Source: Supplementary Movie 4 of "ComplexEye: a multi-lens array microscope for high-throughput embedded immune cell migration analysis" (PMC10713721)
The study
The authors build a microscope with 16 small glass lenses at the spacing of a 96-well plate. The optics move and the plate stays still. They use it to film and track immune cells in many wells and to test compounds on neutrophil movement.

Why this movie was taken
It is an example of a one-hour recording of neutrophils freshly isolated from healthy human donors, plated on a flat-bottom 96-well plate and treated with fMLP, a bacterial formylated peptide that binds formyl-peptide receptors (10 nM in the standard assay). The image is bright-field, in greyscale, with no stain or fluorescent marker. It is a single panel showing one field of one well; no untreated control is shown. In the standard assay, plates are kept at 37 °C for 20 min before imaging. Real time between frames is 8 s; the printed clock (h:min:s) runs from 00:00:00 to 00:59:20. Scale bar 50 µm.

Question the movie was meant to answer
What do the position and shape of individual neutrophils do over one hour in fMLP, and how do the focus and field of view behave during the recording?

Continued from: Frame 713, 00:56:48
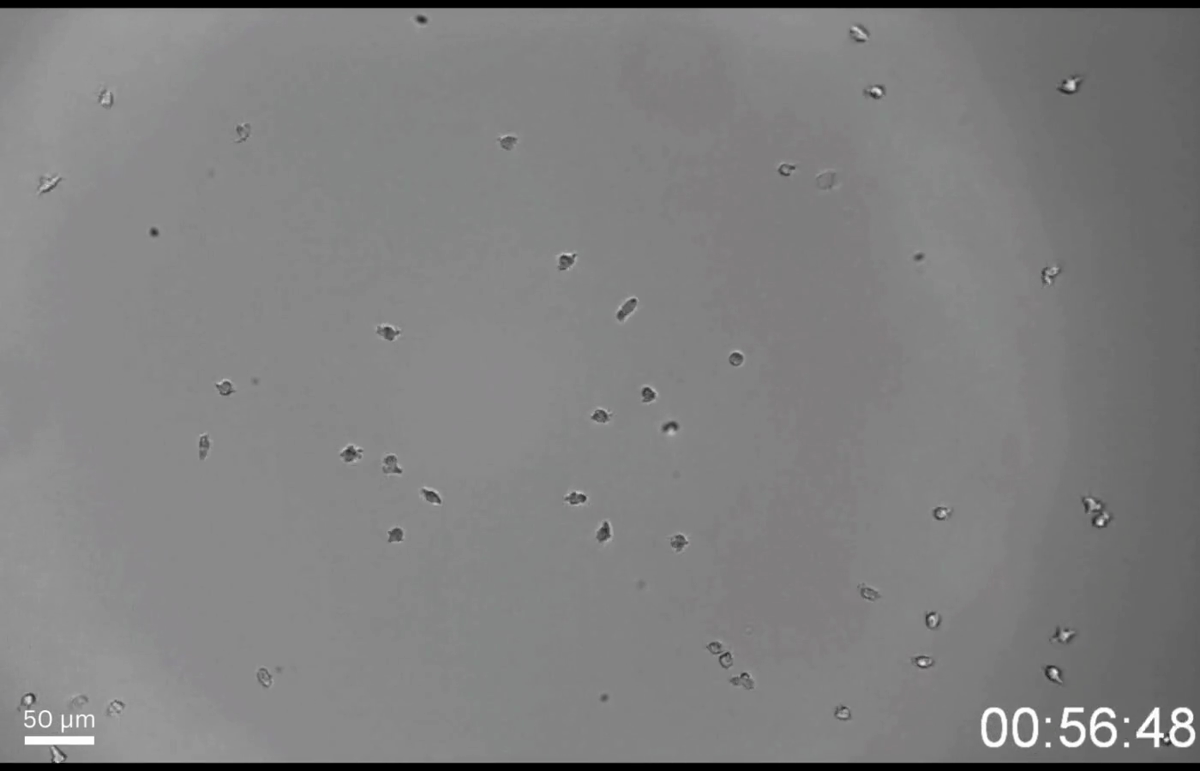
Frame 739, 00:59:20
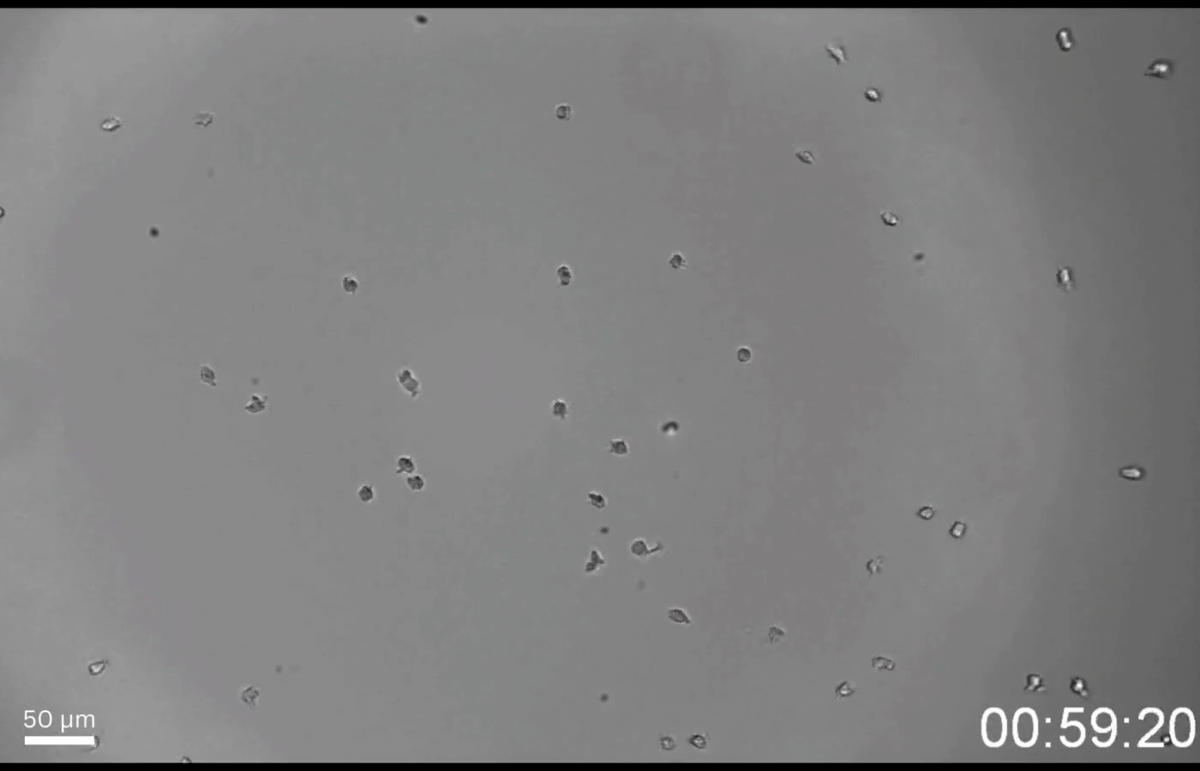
The neutrophils finish the hour still crawling and repolarising. Over the last ten minutes they typically cover about 11 µm/min, little below the 12–14 µm/min of the first twenty, so stalls reflect individual cycles more than a shared shutdown; without an untreated well here, this movie cannot show fMLP's share. Left of centre, one cell leaves the loose group, covering about 60 µm (roughly 24 µm/min), while two others close to about 15 µm. The row at lower right breaks up, and a pair at left meets around 57:52, then parts to about 40 µm. A cell near the crescent-like body passes it and moves on. Chance encounters still fit best.

Below centre, a cell advances, stretches to about 25 µm by 58:16, then rounds up with a thin, knobbed process to one side, probably a retained rear. Beside it, another neutrophil moves off a dark speck, its tapered end still resting on it at 57:52. The speck lay at that spot from the first frame, so the cell neither shed it nor carried it away.

The long-resting cell shifts only about 6 µm. Other specks hold position and outlines remain crisp, so neither stage drift nor focus loss explains these changes.

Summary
A human neutrophil crawls by keeping one actin-rich front and a contractile rear. fMLP receptors are known to promote this through Gi and PI3K/Rac, with RhoA/myosin contracting the rear; none is labelled here. If fMLP is uniform, as is likely, each cell must choose its own front; in neutrophil-like HL-60 cells uniform fMLP does start random migration (PMC2518103). At 00:00:00 many cells are already irregular and ruffled. By 00:00:32 the fastest move about a body length in 16 s, with neighbours heading different ways. From 8 min onward, cells run, stall, reshape and restart: one runs about 90 µm in 4 min, then turns back by 00:08:00. Protrusion often fails to become travel, and some cells trail thin tails. One cell crawls in about 75 µm, then stops at about 15 min and stays arrested to the end. A tailed cell draws in its tail by 00:19:12, leaves on a new course after 00:20:40, and covers about 70 µm in 80 s by 00:27:12. Contacts form and dissolve, including a loose trio around 43–49 min, without a growing cluster. Cells still crawl and repolarise at 00:59:20.

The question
The movie answers the descriptive question clearly, but not what fMLP causes. Most neutrophils change position and shape repeatedly for the whole hour without a common heading. Over about a minute a cell typically covers 12 µm/min; a tenth of such steps exceed 23 µm/min, bursts approach 50, and reversals reduce net travel. Typical speed falls only slightly, to about 11 µm/min in the last ten minutes, and lasting arrest is rare. The fixed specks keep their positions from first to last frame, so the field is stable. Central outlines stay equally crisp, so focus holds, although edge cells look brighter throughout. Cells cross the field's borders, so some tracks are incomplete. No untreated well is shown; in the study's Supplementary Movie 5 most buffer-treated neutrophils stay round and move several-fold more slowly than those in fMLP (roughly 2 against 10 µm/min), so fMLP probably drives most of this crawling.

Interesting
First, one round cell arrests for about 45 min after crawling for 14. It then shifts only a few micrometres and briefly becomes two-lobed at 00:29:20 before rounding again. It resembles the round cells of buffer wells, so it may have lost its response to fMLP, but failing polarity or early death are also guesses. A calcium or Rac reporter with annexin V would separate them. The crescent-like object is a different case: its outline never changes even when neutrophils crawl across it, as with the specks, so it is probably a particle or dead cell.

Second, restarting needs a new front as well as a freed rear. The first tailed cell advances as its tail is pulled in (00:00:00–00:00:32), but the later one lingers about 90 s after its tail is gone. I am moderately confident. Integrin blockade, ROCK or myosin inhibition, and a front reporter could test which step limits a run.

Third, neutrophils meet often yet do not swarm; their spacing is no tighter than random placement would give, from start to end. Attractant signalling may be too weak. Masking by fMLP is possible, since fMLP can override LTB4 and IL-8, but at 10 nM that inhibition was slight (PMC5342050). I am fairly sure swarming is absent, unsure why. Comparing encounter durations with simulated random walkers, with and without LTB4-receptor blockade or fMLP, would test this.

